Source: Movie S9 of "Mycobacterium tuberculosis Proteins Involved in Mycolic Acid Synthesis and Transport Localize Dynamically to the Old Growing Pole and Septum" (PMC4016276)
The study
The authors tag Mycobacterium tuberculosis enzymes of the fatty acid synthase-II (FAS-II) system, which makes mycolic acids for the cell envelope, and a mycolic acid transporter. They film them in living Mycobacterium smegmatis, a non-pathogenic model, to see where they are during growth and division.

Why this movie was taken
It follows one FAS-II condensing enzyme, KasA, together with Wag31, a protein already used as a marker of the old cell pole. GFP-KasA (green) is made from an acetamide-inducible promoter (0.02% acetamide); mCherry-Wag31 (red) is made constitutively from a chromosomal copy. Bacteria grow under an agar pad at 37°C; time zero comes after about three hours of pre-incubation with inducer. Left panel: bright field (blue) merged with GFP and mCherry. Right panel: GFP and mCherry only. Wide-field fluorescence, one frame every 15 min, clock in hours from 00:00 to 17:00. Scale bar 5 µm.

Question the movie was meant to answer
How are GFP-KasA and mCherry-Wag31 distributed in the cells as they grow and divide, and does either distribution change over time?

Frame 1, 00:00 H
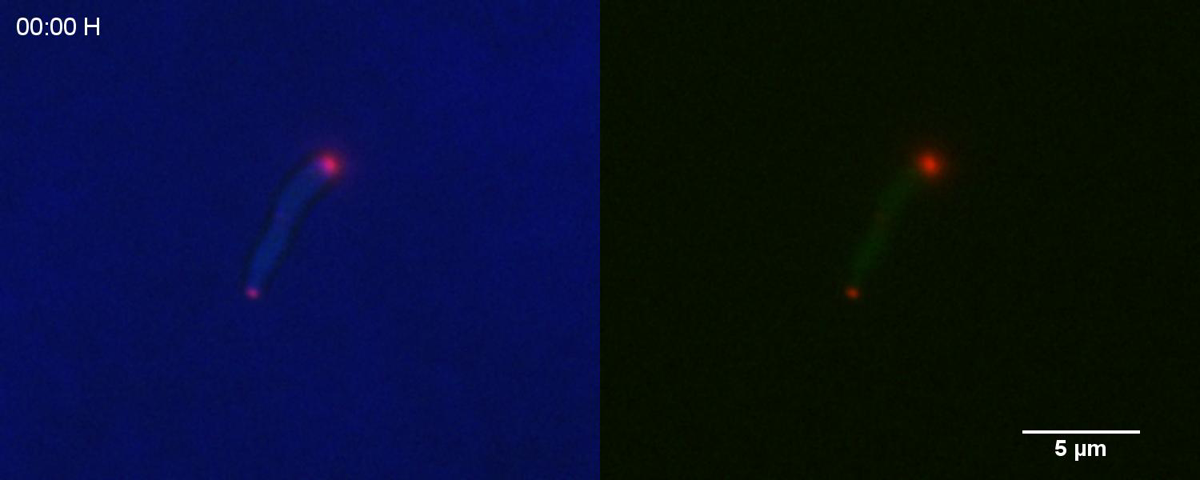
Mycobacteria build new envelope at their poles rather than along their side walls. Wag31 (DivIVA) collects at the curved membrane of the pole and, in other work, helps organise growth there, with the old pole usually holding more Wag31 and elongating faster. That envelope needs mycolic acids, whose long chains are extended by FAS-II. KasA is one of its condensing enzymes, adding two-carbon units to acyl chains carried on AcpM. The experiment asks whether KasA works throughout the cytoplasm or gathers where envelope is being made, at the poles and the septum, and whether this changes through the cell cycle.

A single, slightly curved rod about 6.5 µm long starts the movie. It is already polarised: mCherry-Wag31 forms a large, bright focus at one pole and a much smaller one at the other, so the brighter end is probably the old pole. A very faint Wag31 signal near mid-cell, where the outline seems slightly pinched, may mean that a division site is being prepared, but one frame cannot establish this. GFP-KasA is weak and spread along the cell body, with no clear focus, so after three hours of inducer the enzyme has accumulated only modestly. At this level, a small enriched pool could go undetected.

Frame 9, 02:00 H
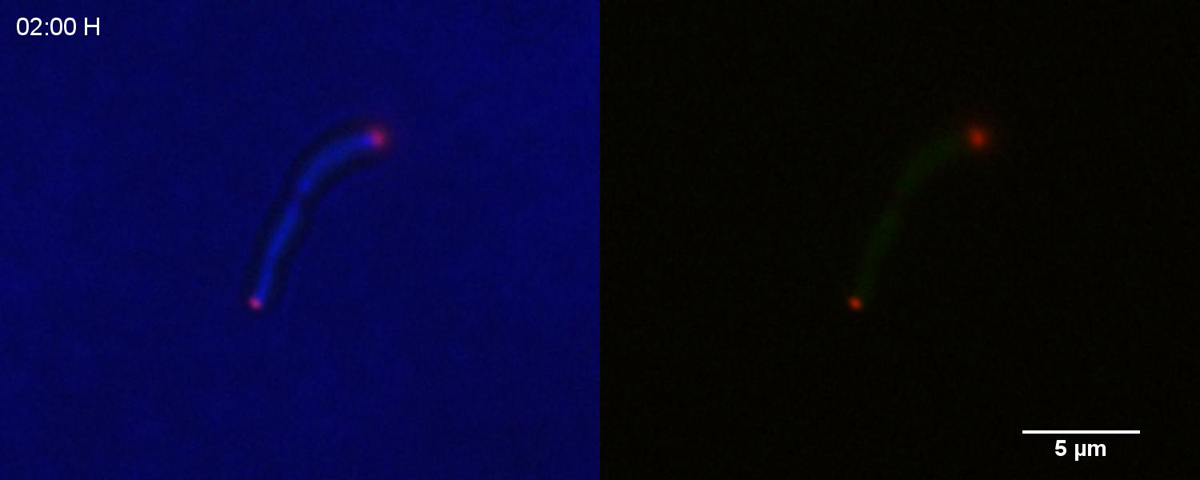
The bacterium elongates while apparently completing a division begun before the movie: pole-to-pole length rises from about 6.5 to 9 µm in two hours. The mid-cell Wag31 stays at the pinch. From 00:45 the sharper frames show it as a stronger spot and a fainter partner about 0.75 µm apart, with the GFP-KasA dip between them, as expected if two new poles already face each other across a septum. Both spots are barely detectable at 02:00. In other work Wag31 reaches the septum just before division (PMC9878328), so the cytoplasm may already be partitioned, although the halves remain joined.

Both halves lengthen, so growth is not confined to the pole with more Wag31. The half with the smaller focus gains at least as much length, giving no sign here of the expected old-pole advantage.

GFP-KasA extends through both growing halves but is weaker at the pinch, probably because there is less cytoplasm there. It forms no visible polar or septal focus, so any enriched pool is still undetected. Brightness changes, including dimming of both markers at 02:00, probably reflect focus or illumination rather than protein loss.

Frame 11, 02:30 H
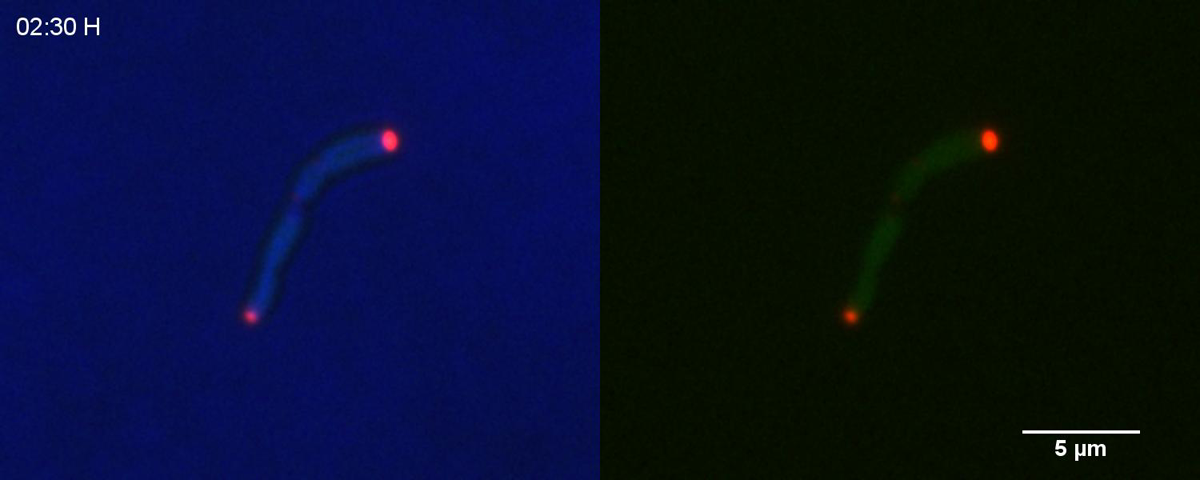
Both halves keep lengthening while still joined, so division has sealed neither one off from growth nor separated them. Each gains roughly 0.5 µm in half an hour, and the whole bacterium approaches 10 µm. The half with the smaller Wag31 focus again keeps pace, so the amount of Wag31 at a pole does not predict elongation here.

Wag31 is visible again at the pinch, which supports dimming rather than loss at 02:00. It probably marks the membranes that will become the new poles. A second, very faint Wag31 spot lies in the brighter-pole half, about 1.7 µm from the pinch. It could be an early site for the next division or simply a small membrane cluster.

GFP-KasA still fills both halves evenly, with a gap at the pinch and no focus alongside either polar Wag31 cluster. Both markers brighten together with the background, so neither the stronger polar Wag31 nor the clearer GFP-KasA can be taken as accumulation.

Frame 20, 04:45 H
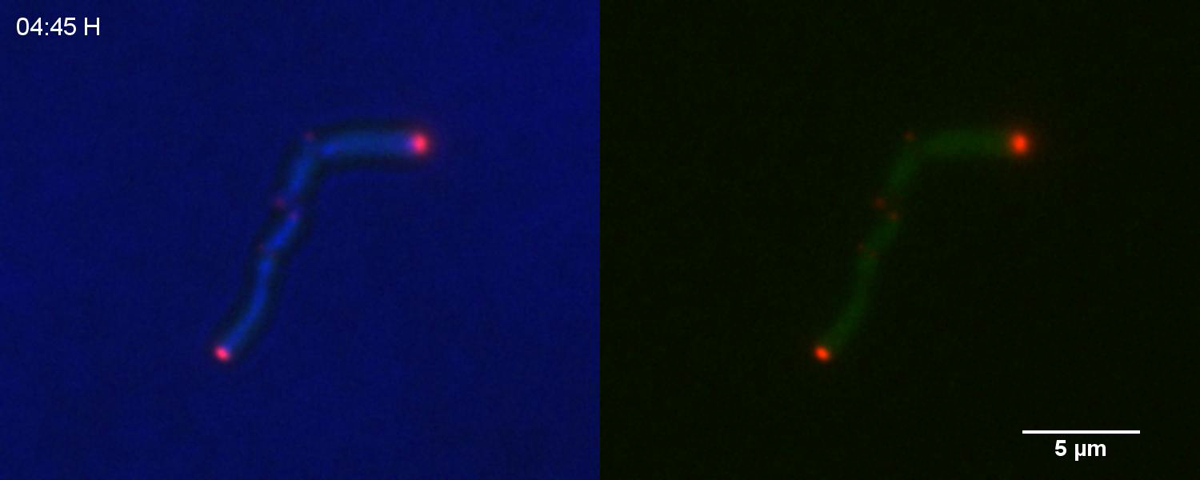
The two halves are becoming separate cells, and each is already preparing its next division. The fainter of the two Wag31 spots at the pinch brightens after 03:45, and the pair then shifts onto slightly offset cell ends. By 04:45 they sit side by side, so each probably marks a new pole, although the cells still touch.

The faint spot noted in the brighter-pole cell persists and now lies at a sharp kink, where from about 04:00 Wag31 spans the narrowing and GFP-KasA dips, favouring a division site over a passing cluster. A matching site appears in the sister, first as one faint spot from 03:45 and then, by 04:30, as paired spots about 0.45 µm apart on opposite sides of the cell, as an edge-on septal ring would look. Both sites lie closer to the new pole.

Measured between its own poles, the brighter-pole cell gains about 2.4-2.8 µm and its sister about 2.0 µm, only a modest lead for the cell with much more Wag31. Roughly half of the brighter cell's gain lies between the kink and the new pole, so growth probably also occurs at the new pole or the septum.

GFP-KasA remains diffuse in both cells, without foci at old poles, new poles or division sites.

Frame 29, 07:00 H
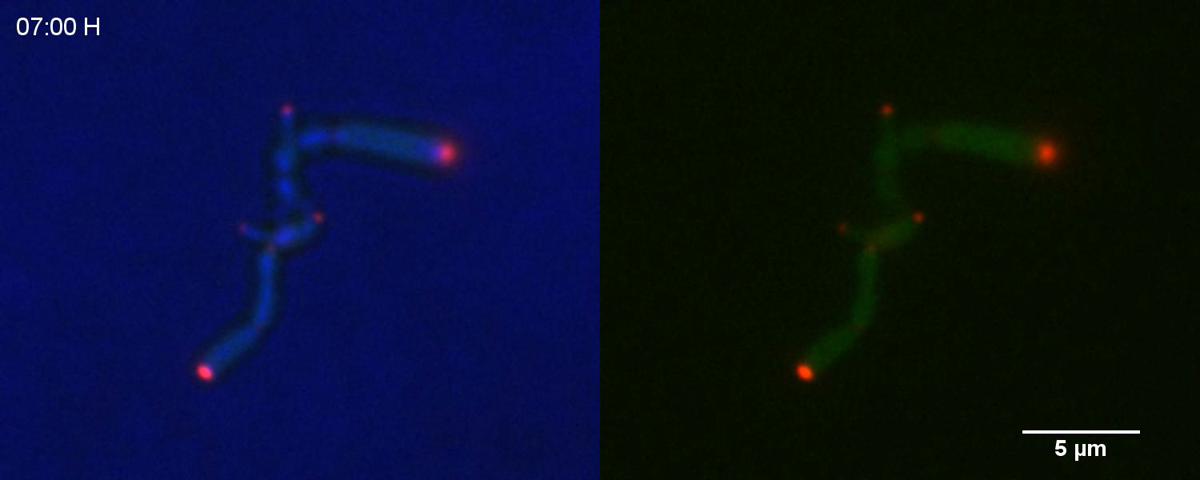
Both cells are growing sideways at their suspected division sites: Wag31 clusters there have become tips of new outgrowths. At the kink, the spot moves steadily outward on a thin projection, about 1.3 µm long by 07:00. In the sister, one of the paired spots rides out on a similar projection while the other stays at its base, on the old-pole side. These may be true side branches, or new poles growing past each other because the daughters stay attached. In other work, M. smegmatis that cannot cleave its septa mislocalises Wag31 there and sends out lateral buds (PMC5430687); here the extra mCherry-Wag31, or the induced KasA, may contribute.

The old-pole arms lengthen by roughly 1.5-2 µm, and the brighter one widens. The sister's new pole also extends. The brighter-pole cell's new pole brightens until about 06:15, then blurs into a haze over the sister, probably because that end slides past its neighbour out of focus.

Faint new Wag31 spots appear at a narrowing in the brighter-pole arm and a bend in the sister's arm, and could precede either division or branching.

GFP-KasA remains diffuse, without foci at the outgrowth tips; its stronger signal in the widened arm probably reflects more cytoplasm.

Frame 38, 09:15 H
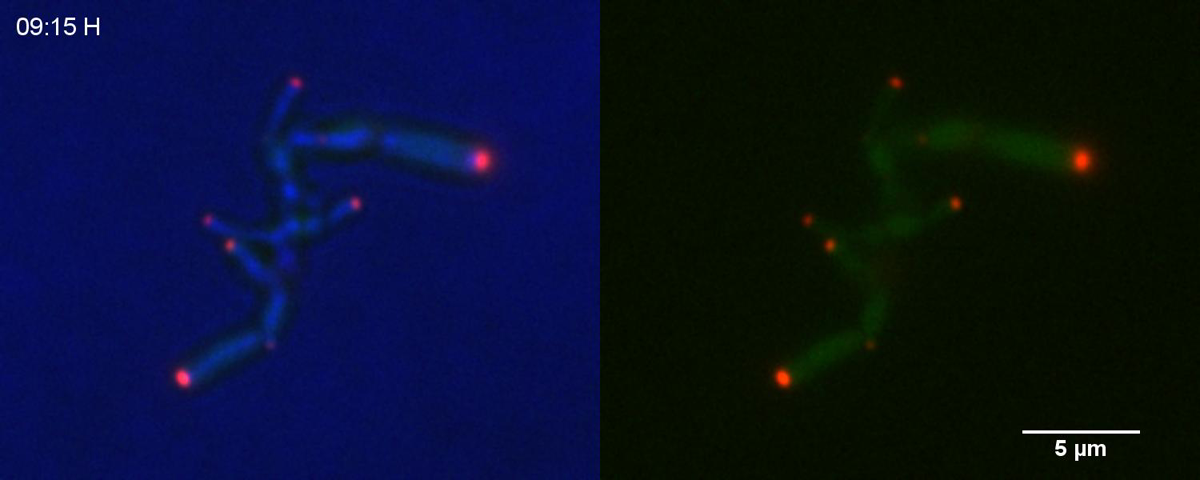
The sister appears to have divided at the site of its paired Wag31 spots. The spot at the base of the outgrowth is now brighter and caps the inner end of the old-pole arm, and it slides about 1.7 µm alongside the neighbouring outgrowth, so one of the two new poles probably grew sideways. Between 08:30 and 09:00 that arm folds sharply. The out-of-focus Wag31 of the other cell's hidden new pole lies beside the bend, so the arm may be buckling as cell ends push past each other; a snapping separation could look similar. The faint Wag31 spot seen earlier at a lower bend, nearer the old pole, persists and strengthens.

The brighter arm also bends by 08:30 at a boundary visible in bright field, where GFP-KasA thins, suggesting a new septum. The faint Wag31 spot at its narrowing persists but has not formed a branch.

The other Wag31-capped tips advance about 1.2-1.7 µm, against roughly 1.5 and 1 µm at the old poles, so small Wag31 clusters again support comparable growth. GFP-KasA stays diffuse, and is faintest in the thin outgrowths.

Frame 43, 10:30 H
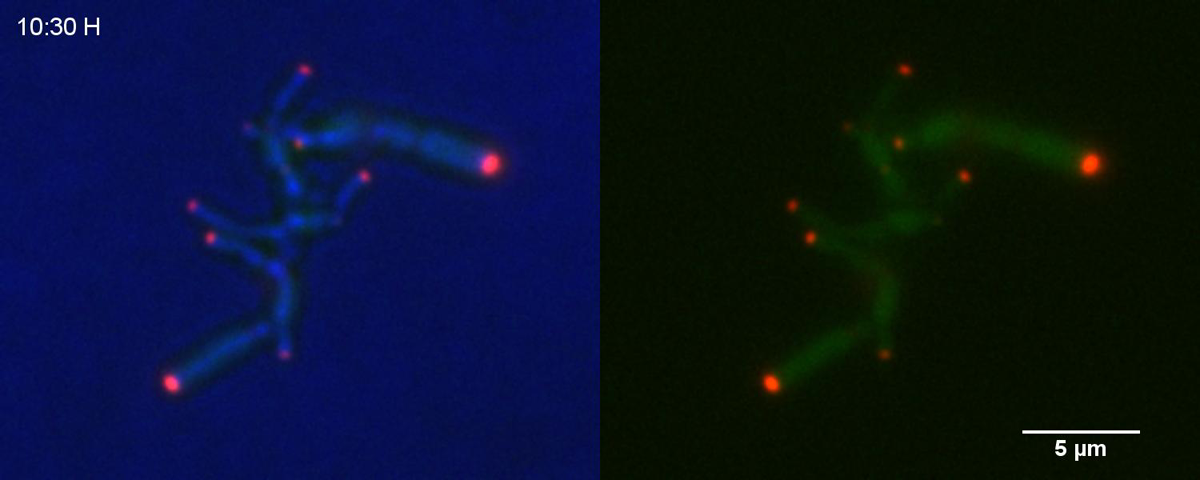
The bacteria are turning old division or branch sites into growing ends. In the brighter-pole arm, the Wag31 spot at the narrowing brightens and moves about 1 µm toward the kink, now capping the arm's inner end, so the narrowing was probably a division site. A faint Wag31 spot emerges on the far side of the kink from 09:45, either the partner pole sliding past or another branch. At the sister's lower bend, Wag31 likewise rides out on a stub, consistent with a separated cell growing past its neighbour.

These inner ends and the branch tips advance roughly 0.6-1.2 µm, some of it by bending, against 0.4-0.5 µm at the Wag31-rich old poles. As the focus shifts to a different level, Wag31 also appears transiently at the suspected septum and right at the sister's fold. The second is probably the brighter-pole cell's new pole, which had slid out of focus there, supporting both earlier readings.

GFP-KasA remains diffuse and thins at the septum. The inner spot carries more mixed signal than the branch tips, and the old poles show some, but bleed-through and underlying cytoplasm could explain it, so a small KasA pool beneath Wag31 is neither shown nor excluded.

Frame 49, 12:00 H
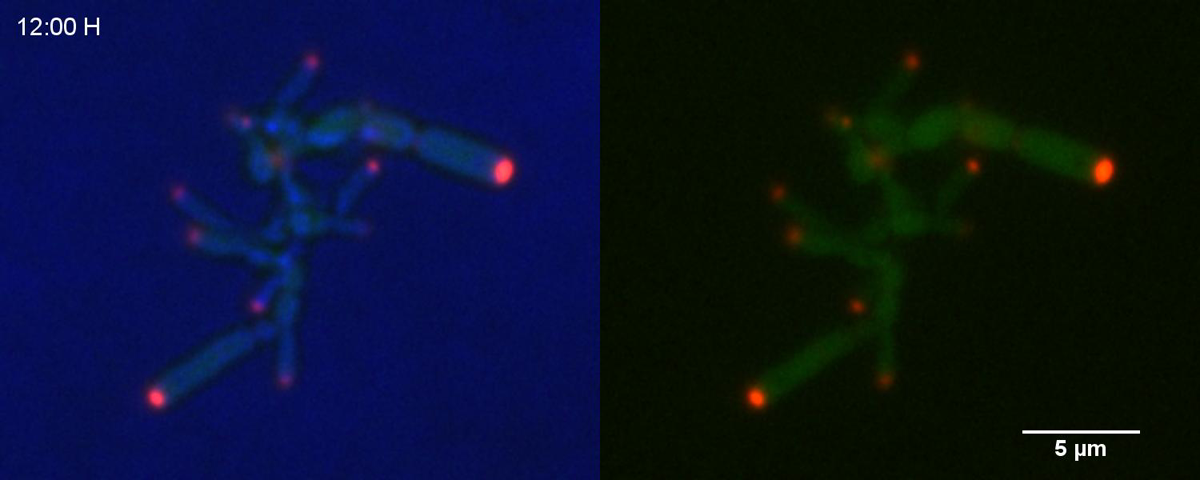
The brighter-pole arm is dividing into several compartments. Two narrowings interrupt it, and GFP-KasA thins at both. At the bend suspected earlier, Wag31 flanks the arm on both sides; a second pinch nearer the old pole holds a faint Wag31 spot. The pinch nearer the old pole comes into view abruptly at 10:45 with a focus shift, so it probably formed earlier, but both persist through 12:00.

The brighter-pole cell's hidden new pole comes back into focus beside the sister's folded arm: its Wag31 moves about 1 µm along the arm, at the tip of a thin rod that is clear in bright field by 11:45. This is probably the old new pole growing past its neighbour rather than a fresh ectopic tip, because its out-of-focus signal led to this place. The stub at the sister's lower bend and a faintly capped end near the original division site each gain about 1 µm. The brighter arm's inner pole moves a similar distance into the kink and blurs, probably overlapping its neighbour. Old poles advance 0.7-0.9 µm, so the inner and branch tips' earlier lead has largely gone.

GFP-KasA remains diffuse, without septal or tip foci; the mixed signal in the middle compartment is probably out-of-focus Wag31.

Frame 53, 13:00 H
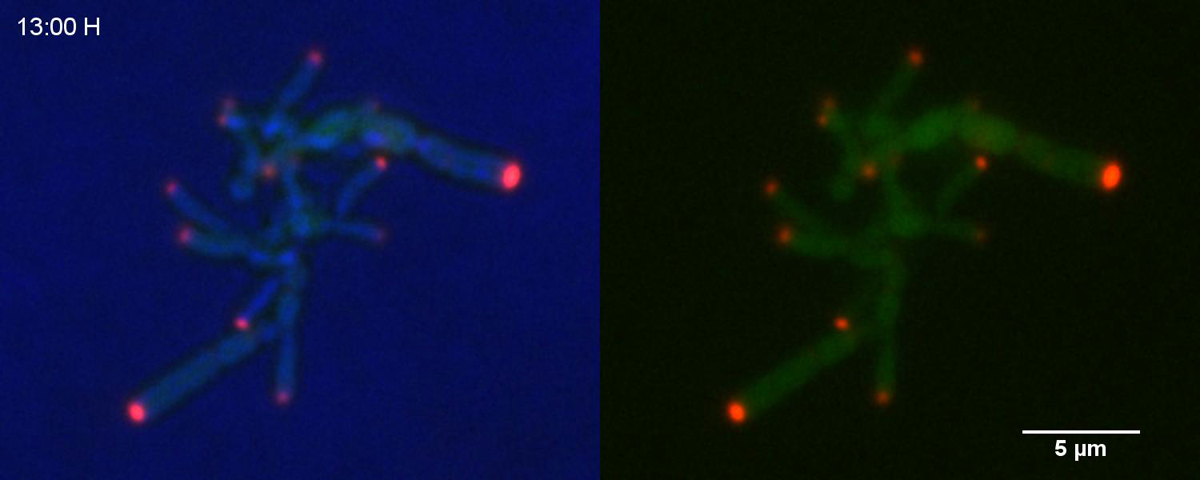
The outer compartment of the brighter-pole arm has probably lost turgor, while its relatives keep growing. Between 12:45 and 13:00 it becomes abruptly thinner and slightly bent, and its GFP-KasA dims. The pole does not retract and neighbouring cells keep their shape, so a general focus shift is unlikely, but local tilting or the start of separation at the pinch could look similar. Its Wag31 cap stays large and bright, as expected for a membrane-bound cluster, and faint Wag31 patches become visible along the compartment. That old pole had advanced only about 0.4 µm.

The sister's old pole and the other cell's Wag31-capped rod beside its arm each gain about 1 µm, so large and small Wag31 clusters again support equal growth. The rod's Wag31 also becomes more compact and brighter. Most other tips, including the stub at the lower bend, advance 0.2-0.7 µm. A very faint Wag31 spot partway along the sister's old-pole arm may be a new division or branch site.

GFP-KasA remains diffuse, with no focus at these tips.

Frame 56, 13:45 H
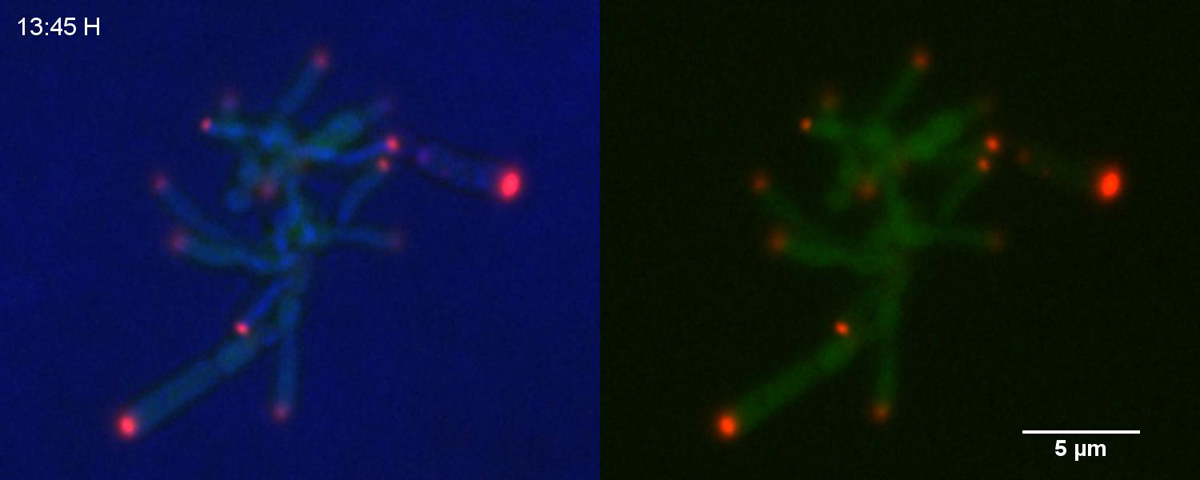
The brighter-pole arm is probably dying compartment by compartment while the other cells grow. The outer compartment loses most of its remaining GFP-KasA by 13:30, strengthening the case for lost turgor. The swollen middle one holds its signal through 13:30, then disappears by 13:45 in both bright field and GFP. The abruptness suggests lysis, although detachment out of focus is possible. The innermost compartment keeps its KasA, so the septa had probably sealed the cytoplasms apart. The cause, perhaps an envelope weakened by misplaced growth, is a guess.

The old-pole Wag31 cap stays bright but stops advancing: Wag31 marks a pole without proving it is growing. KasA's loss around this retained cap fits a largely soluble pool. Where the middle compartment stood, a Wag31-capped thin rod is exposed, supporting my reading of its mixed signal as out-of-focus Wag31.

At 13:15, when focus briefly shifts level, a compact GFP-KasA spot with little Wag31 appears at the inner end of the sister's arm, the first distinct KasA focus of the movie. This end is probably a pole made by division at the lower bend. The focus is not detectable at 13:30 or 13:45, so it may lie at a different depth; a pool at the new pole and an aggregate would look alike. KasA is otherwise diffuse. Allowing for whole-field drift, the sister's old pole gains about 0.4 µm and small Wag31 tips 0.2-0.7 µm.

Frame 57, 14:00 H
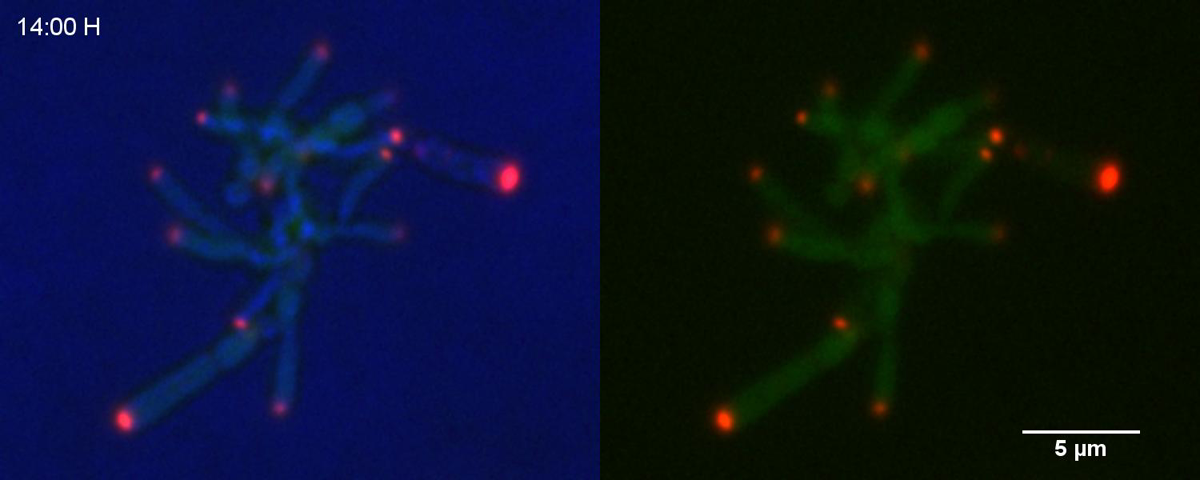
The outer compartment of the brighter-pole arm has now lost nearly all its GFP-KasA, while living neighbours dim only slightly. This fits leakage of soluble protein from a dead cell. A pale outline remains in bright field, as expected if the tough wall outlasts the cytoplasm. The missing middle compartment does not return, which favours lysis or detachment over a brief focus change, without separating the two.

Wag31 still caps the dead pole brightly, with faint patches along the ghost. Once whole-field drift is discounted, this pole does not advance. The two small Wag31 tips beside the vacated space each gain roughly 0.2 µm, as do several other branch tips, and the sister's old pole gains about 0.1 µm, differences too small to rank over 15 minutes. Growth therefore continues in the cells that retain cytoplasm.

A faint KasA-rich spot is visible again at the inner end of the sister's arm, where the focus appeared at 13:15, so that pool was probably not a passing flicker. GFP-KasA elsewhere in the living cells remains diffuse, without tip foci.

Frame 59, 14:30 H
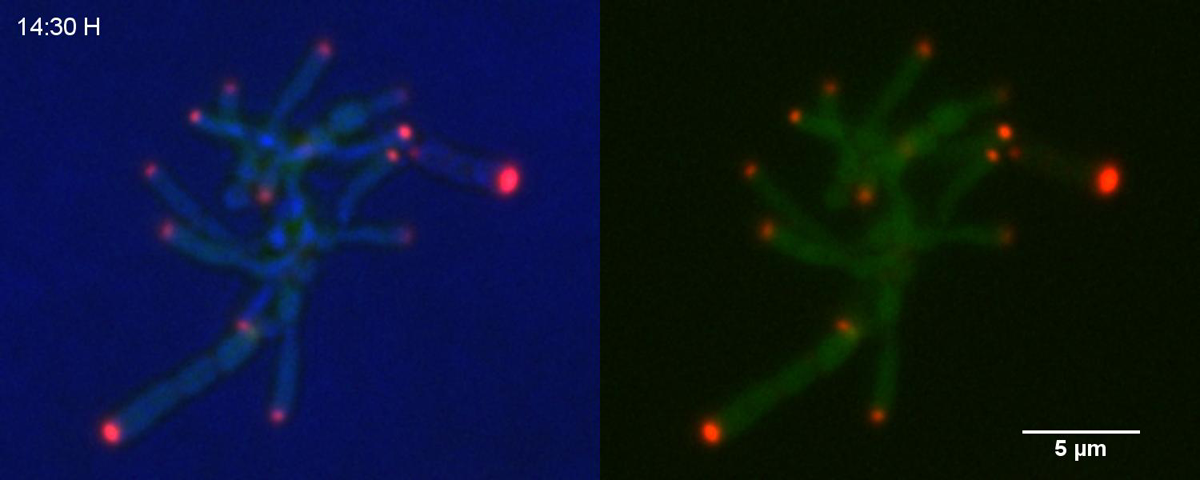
The sister's old-pole arm is probably dividing again while still elongating. Its once fairly smooth outline becomes scalloped by 14:30, with narrowings in bright field and slight dips in GFP-KasA. A barely detectable Wag31 signal lies at the inner narrowing, so the faint spot noted at 13:00 now looks more like a division site than a branch site, although completed septa are not shown.

This old pole advances about 0.7 µm in half an hour, against roughly 0.2-0.5 µm at the small Wag31 tips, a modest lead. The Wag31-capped rod beside the arm hardly advances, perhaps because it presses against the arm.

Right beside the rod's tip, the KasA-rich spot at the arm's inner end grows stronger. Its GFP signal rises nearly as much as its Wag31 signal, far more than at other Wag31 spots, so bleed-through is unlikely to make it, although overlap with the rod mixes the two. KasA may be gathering at this probable new pole, but an aggregate remains possible.

The dead arm stays an almost KasA-free outline with a bright, stationary Wag31 cap, confirming irreversible loss. GFP-KasA remains diffuse elsewhere in living cells.

